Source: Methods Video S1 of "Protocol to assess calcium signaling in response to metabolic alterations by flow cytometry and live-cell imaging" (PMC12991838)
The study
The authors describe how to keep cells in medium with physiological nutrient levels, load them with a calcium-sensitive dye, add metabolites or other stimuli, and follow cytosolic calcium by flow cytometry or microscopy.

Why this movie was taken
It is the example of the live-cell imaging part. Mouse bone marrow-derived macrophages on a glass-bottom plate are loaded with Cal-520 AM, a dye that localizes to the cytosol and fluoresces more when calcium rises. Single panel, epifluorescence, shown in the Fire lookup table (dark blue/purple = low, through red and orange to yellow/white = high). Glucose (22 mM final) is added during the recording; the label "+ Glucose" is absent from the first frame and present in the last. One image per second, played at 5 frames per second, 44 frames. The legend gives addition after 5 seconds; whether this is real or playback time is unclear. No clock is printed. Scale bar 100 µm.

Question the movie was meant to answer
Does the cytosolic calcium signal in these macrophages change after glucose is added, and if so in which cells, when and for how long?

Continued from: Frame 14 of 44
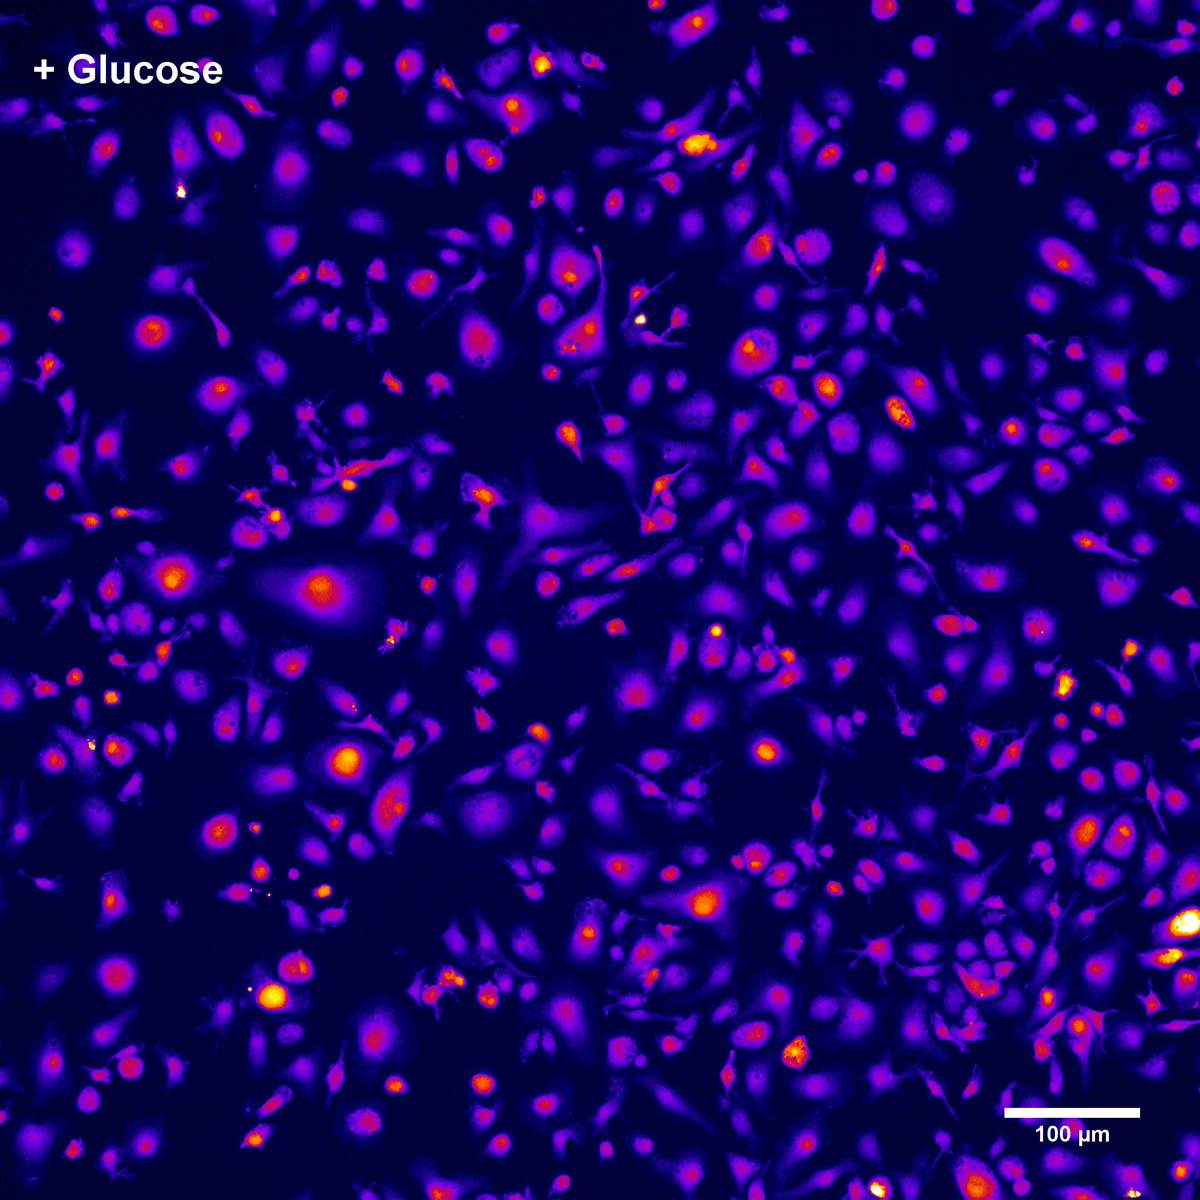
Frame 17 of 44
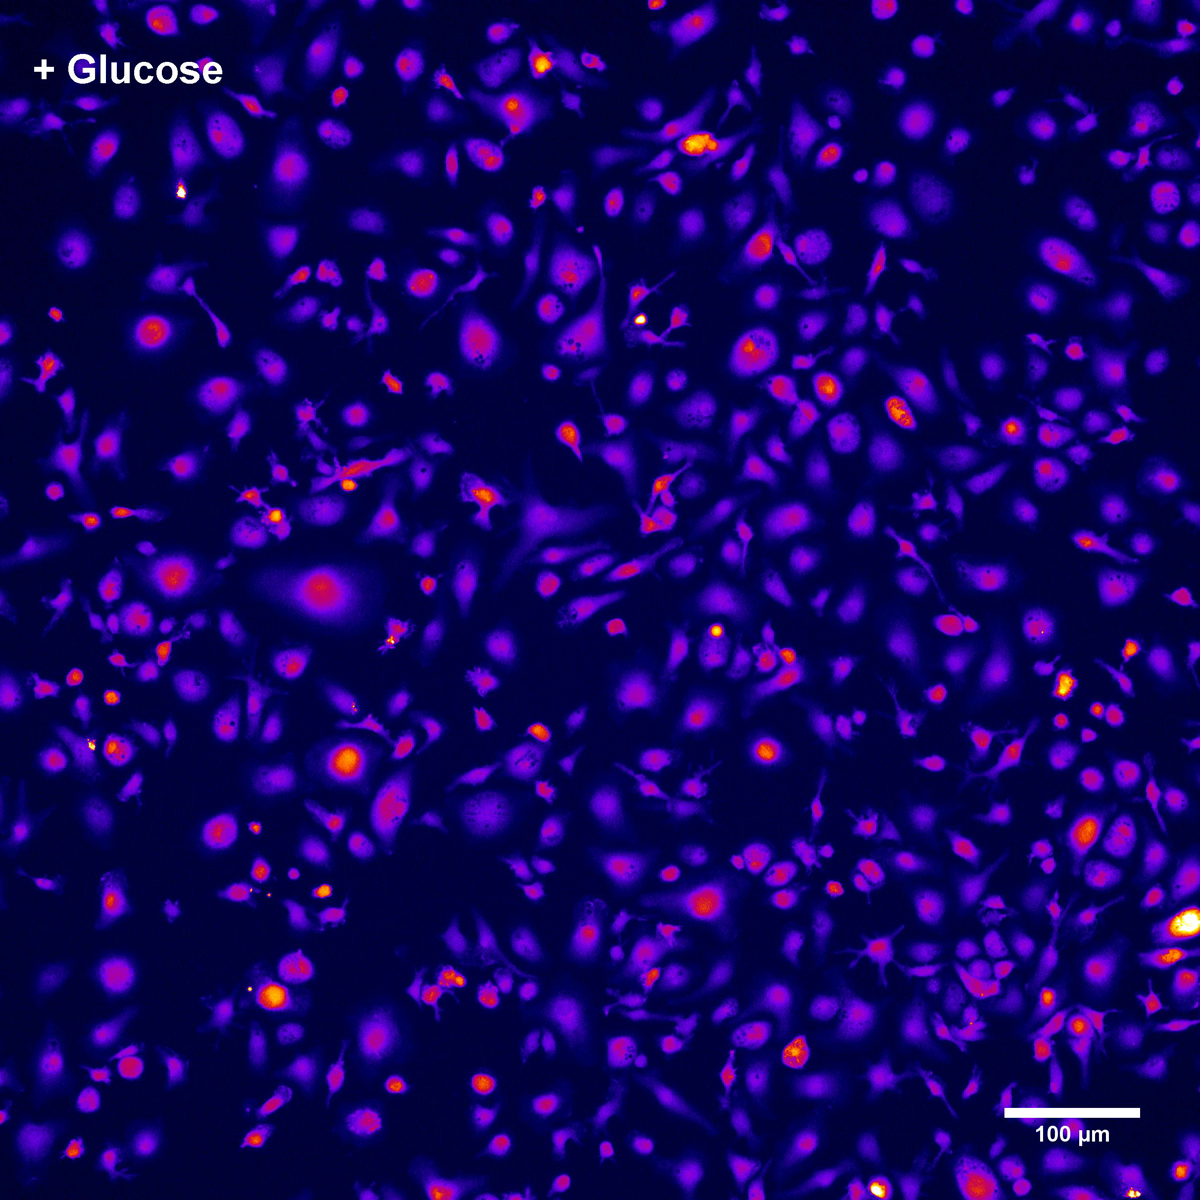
The macrophages keep clearing calcium, and the late responders now join the decline, about 12 seconds after the label. The broad triangular cell in the lower centre, which held at frame 14, fades steadily to frame 17. Its transient therefore peaked later and lasted longer than the roughly six-second pulse in the vacuole-bearing cell. The large teardrop-shaped cell keeps dimming, and two adjoining large cells above the centre lose their bright spots. Such staggered recovery probably reflects differences in store release, calcium entry and pump capacity between cells.

The typical cell now sits about a tenth below its pre-addition signal. A slow loss of signal was already under way before the addition, so dye bleaching or leak explains part of this undershoot. In a touching pair near the right edge, one cell dims clearly while its partner stays bright. Several compact cells, including the brightest at that edge, hardly change, so sustained calcium, heavy dye loading or damage are all possible there. I see no second population-wide rise. With glucose presumably still present, the broad response so far looks transient, fitting a brief trigger or rapid adaptation.

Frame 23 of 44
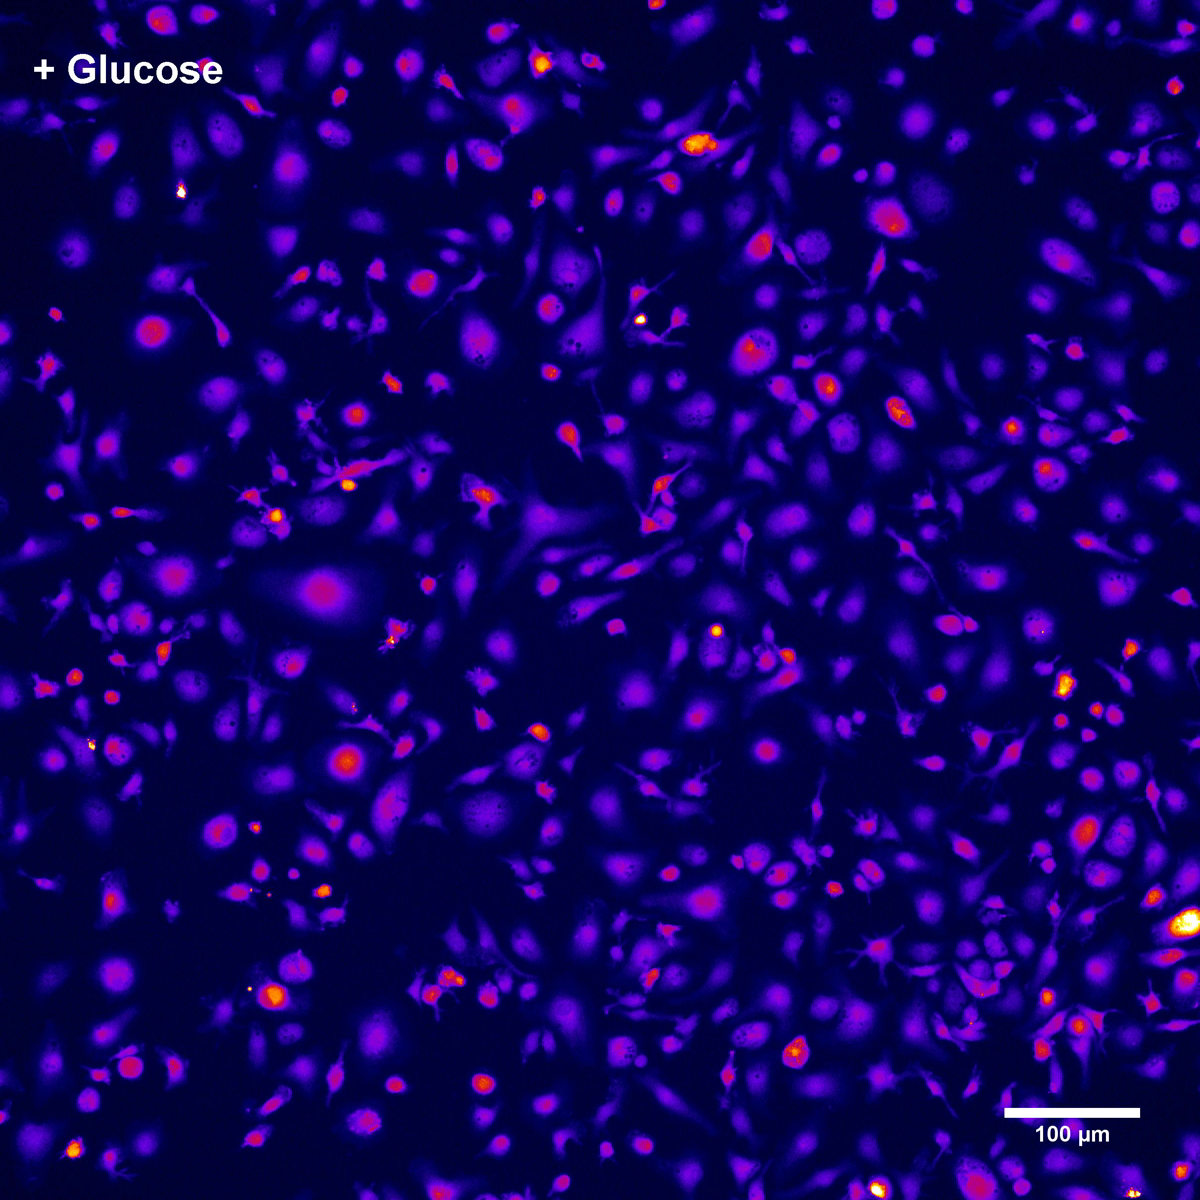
The population settles toward a lower signal about 18 seconds after the label, while a few macrophages fire on their own. The typical cell is now nearly a fifth below its pre-addition level. The steady loss seen before the addition, about 0.4% per second, would account for somewhat under half of that; the rest could be lower calcium or faster dye loss. The teardrop-shaped and broad triangular cells fade further, and the very bright round cell below the teardrop also falls clearly, after a modest rise of its own with the others. Part of its high signal was therefore probably calcium, not only heavy dye loading.

The clearest rise is in a rounded cell in the upper right. It gains little until about frame 19, then climbs steadily over roughly four seconds to frame 23, more than doubling its signal, while the large pale cell touching its surroundings stays dim. It had hardly taken part in the shared response. Smaller rises appear in scattered cells elsewhere, without a wave between neighbours. This isolated, gradual onset fits store release or channel entry triggered within single cells. It could be spontaneous or a delayed glucose effect, but the movie shows no renewed shared response.

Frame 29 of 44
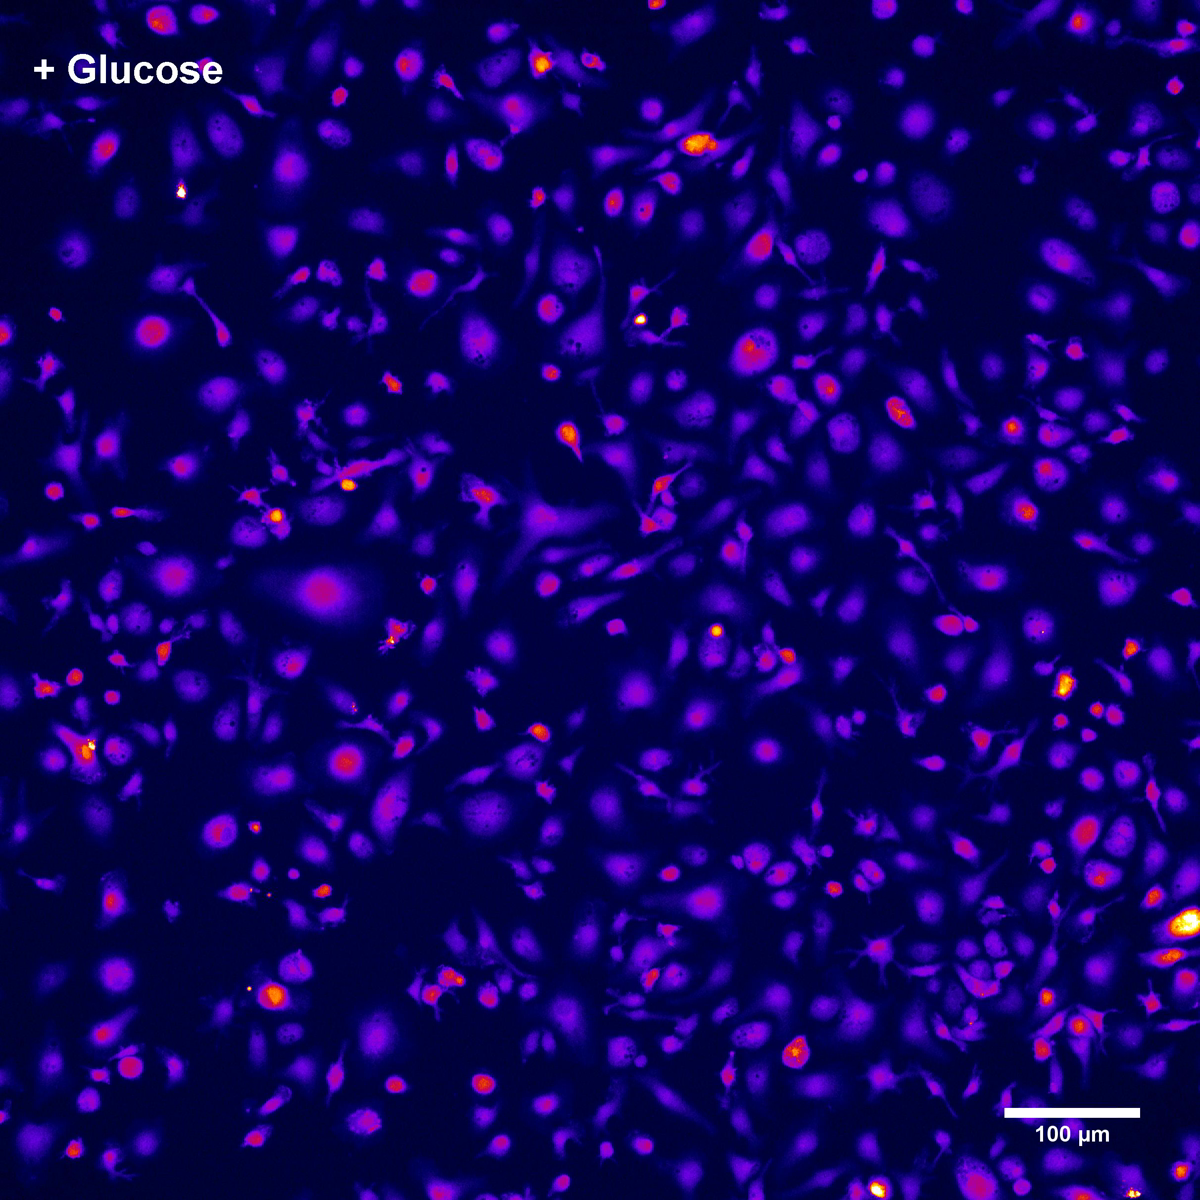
The macrophages now produce scattered calcium pulses with no shared rise, about 24 seconds after the label. The rounded upper-right cell peaks at frame 24, loses about half of its pulse by frame 27 and most of it by frame 29. Including the slow rise, its pulse lasts roughly ten seconds, clearly longer than most of the early shared transients. Its calcium control is intact, and pumps probably cleared what release or entry had let in.

Other cells start at different times. A small tapered cell near the centre brightens modestly by about frame 26 and stays high; a rounded cell toward the right edge climbs over several seconds to frame 29. A spread, branched cell near the left edge lights up from about frame 26 to frame 29, out into its arms, while its touching neighbours barely change. It had already pulsed with the shared response, so its release or entry pathway had recovered within about twenty seconds. This independent timing argues against a message passing between neighbours and probably reflects each cell's own release threshold. Spontaneous firing and a lingering effect of glucose remain indistinguishable, especially with so short a baseline.

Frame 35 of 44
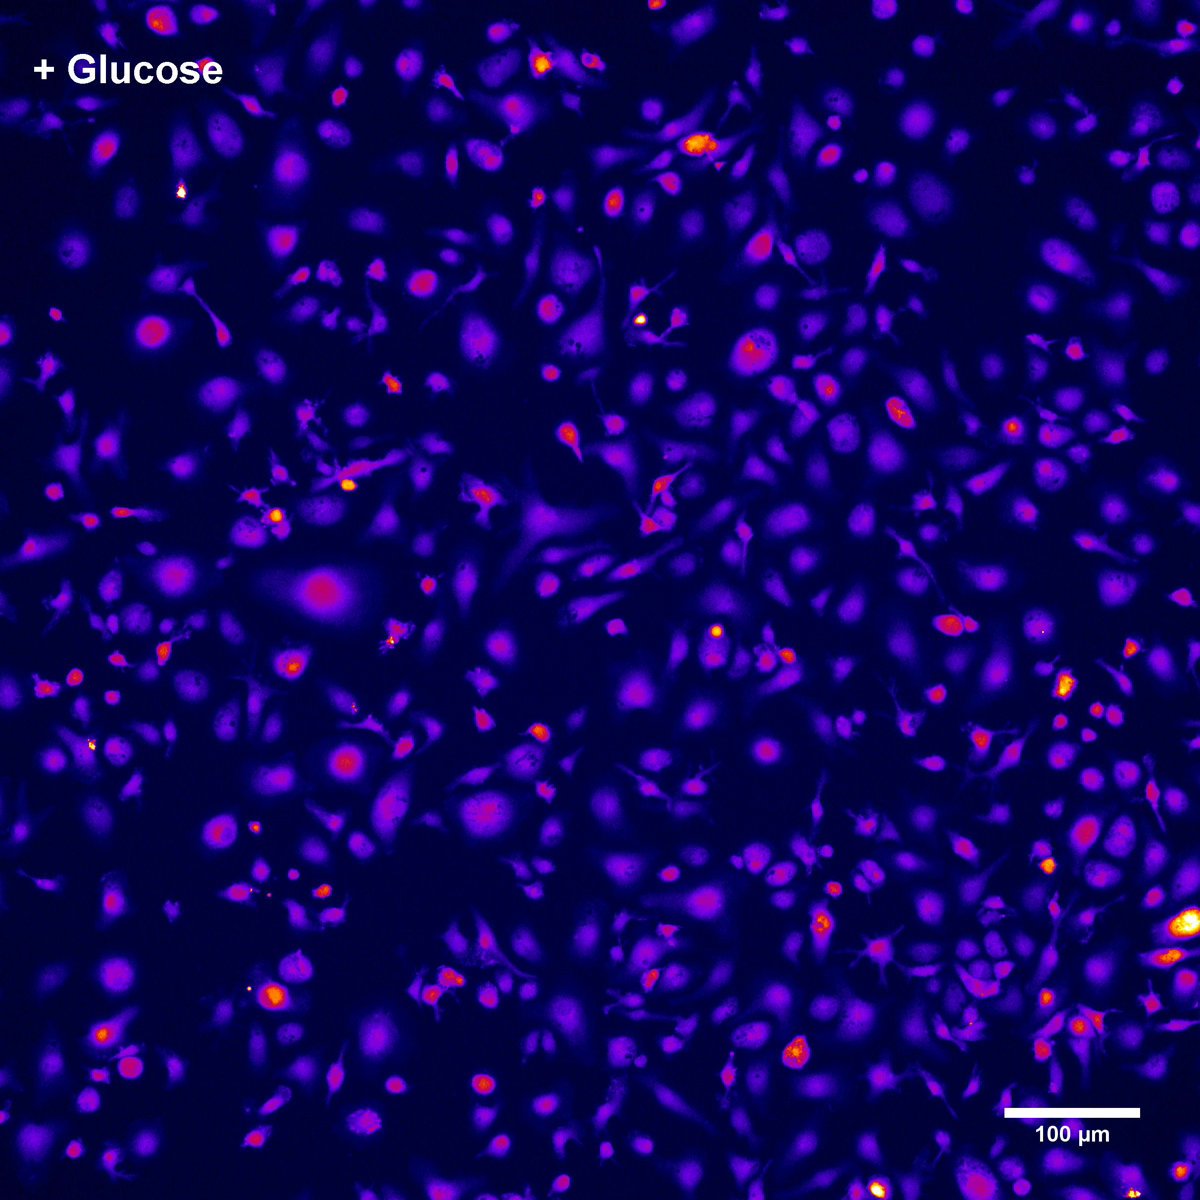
The macrophages keep firing independent calcium pulses, about 30 seconds after the label, with no second shared response. The branched cell near the left edge loses about half of its pulse within two to three seconds of frame 29 and all of it by frame 35, arms included. Its shape is unchanged, so the loss reflects calcium removal rather than retraction. The rounded cell toward the right edge also returns most of the way to its earlier level, and the small tapered central cell falls back to its own, still fairly bright, resting level.

New responders start at different times. A cell near the lower left, already rising slightly before frame 29, climbs for several seconds and peaks at frame 34; a rounded one above it rises only from frame 31. A small cell right of the lower centre jumps from dim to bright between frames 34 and 35, more than doubling, fast enough for abrupt channel opening.

The same large vacuole-bearing cell that pulsed around frame 8 rises again gradually over the last few seconds, so its store or entry pathway had recovered within about 25 seconds. Repeated firing fits IP3-driven cycling, but neither that mechanism nor glucose dependence is shown.

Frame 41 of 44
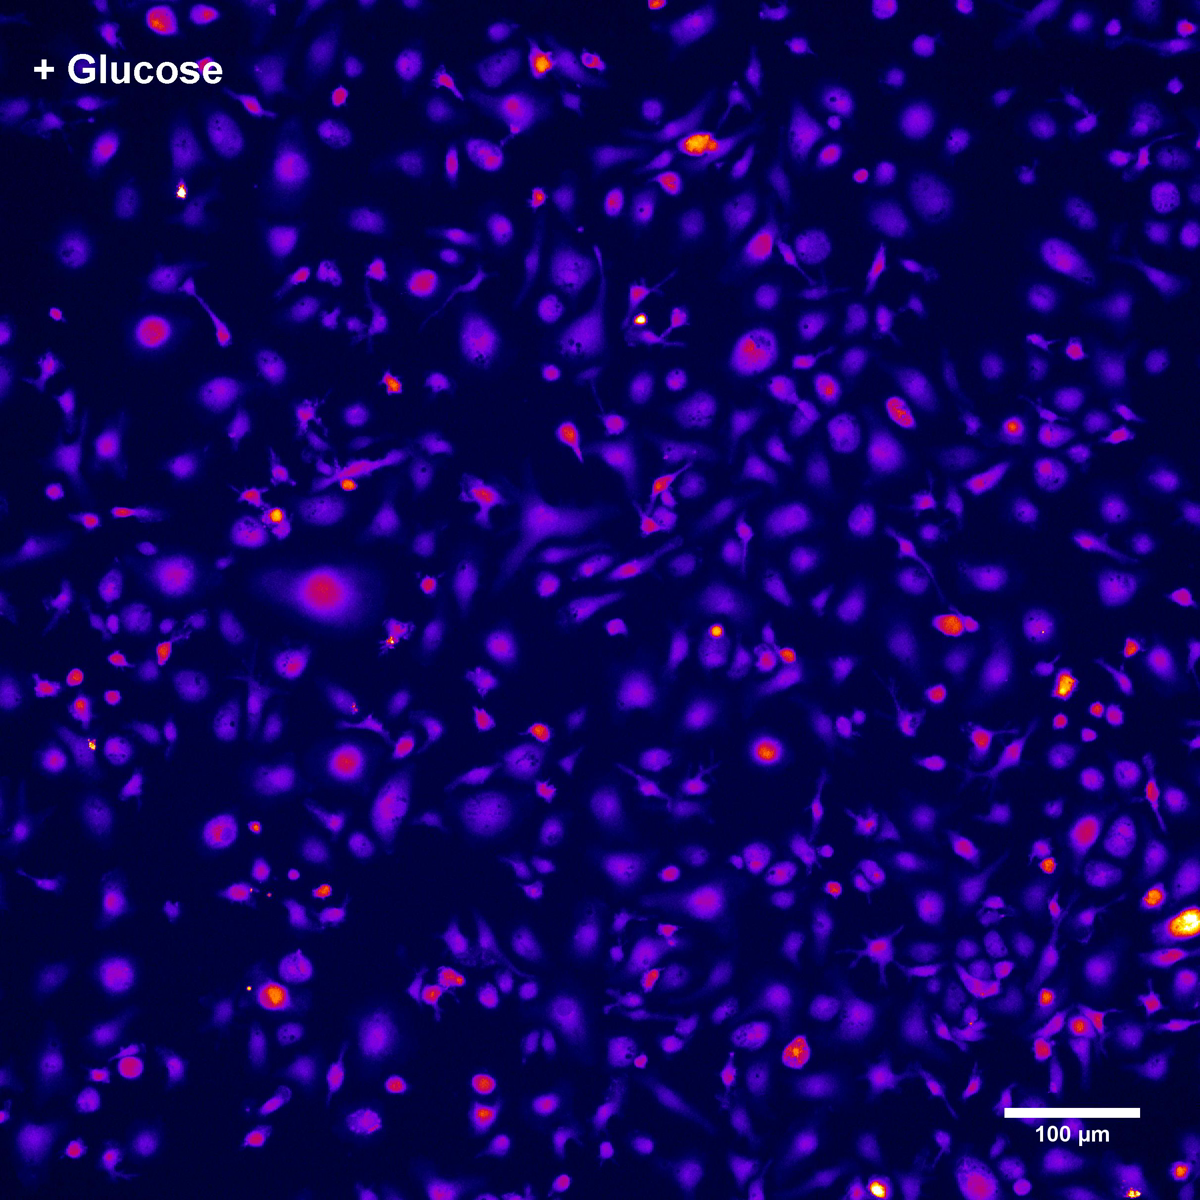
The macrophages continue to fire and clear calcium one by one, about 36 seconds after the label. The large vacuole-bearing cell completes its second pulse, peaking around frames 36 to 37 and becoming dim again by about frame 40. It therefore recovers twice within the recording, as expected if its pumps still work and its calcium source is renewable. The lower-left responder loses its signal over about three seconds, and the small cell that jumped at frame 35 also returns to a low level.

Kinetics differ in the new responders. A small cell near the left edge goes from dim to bright between frames 37 and 38, then fades partly by frame 41, suggesting abrupt channel opening followed by slower removal. A rounded cell right of the lower centre instead climbs over several seconds and is still bright. Most cells stay steady, so there is no renewed shared response. These pulses may be ongoing spontaneous activity, and a glucose effect on their frequency cannot be judged from so short a baseline.

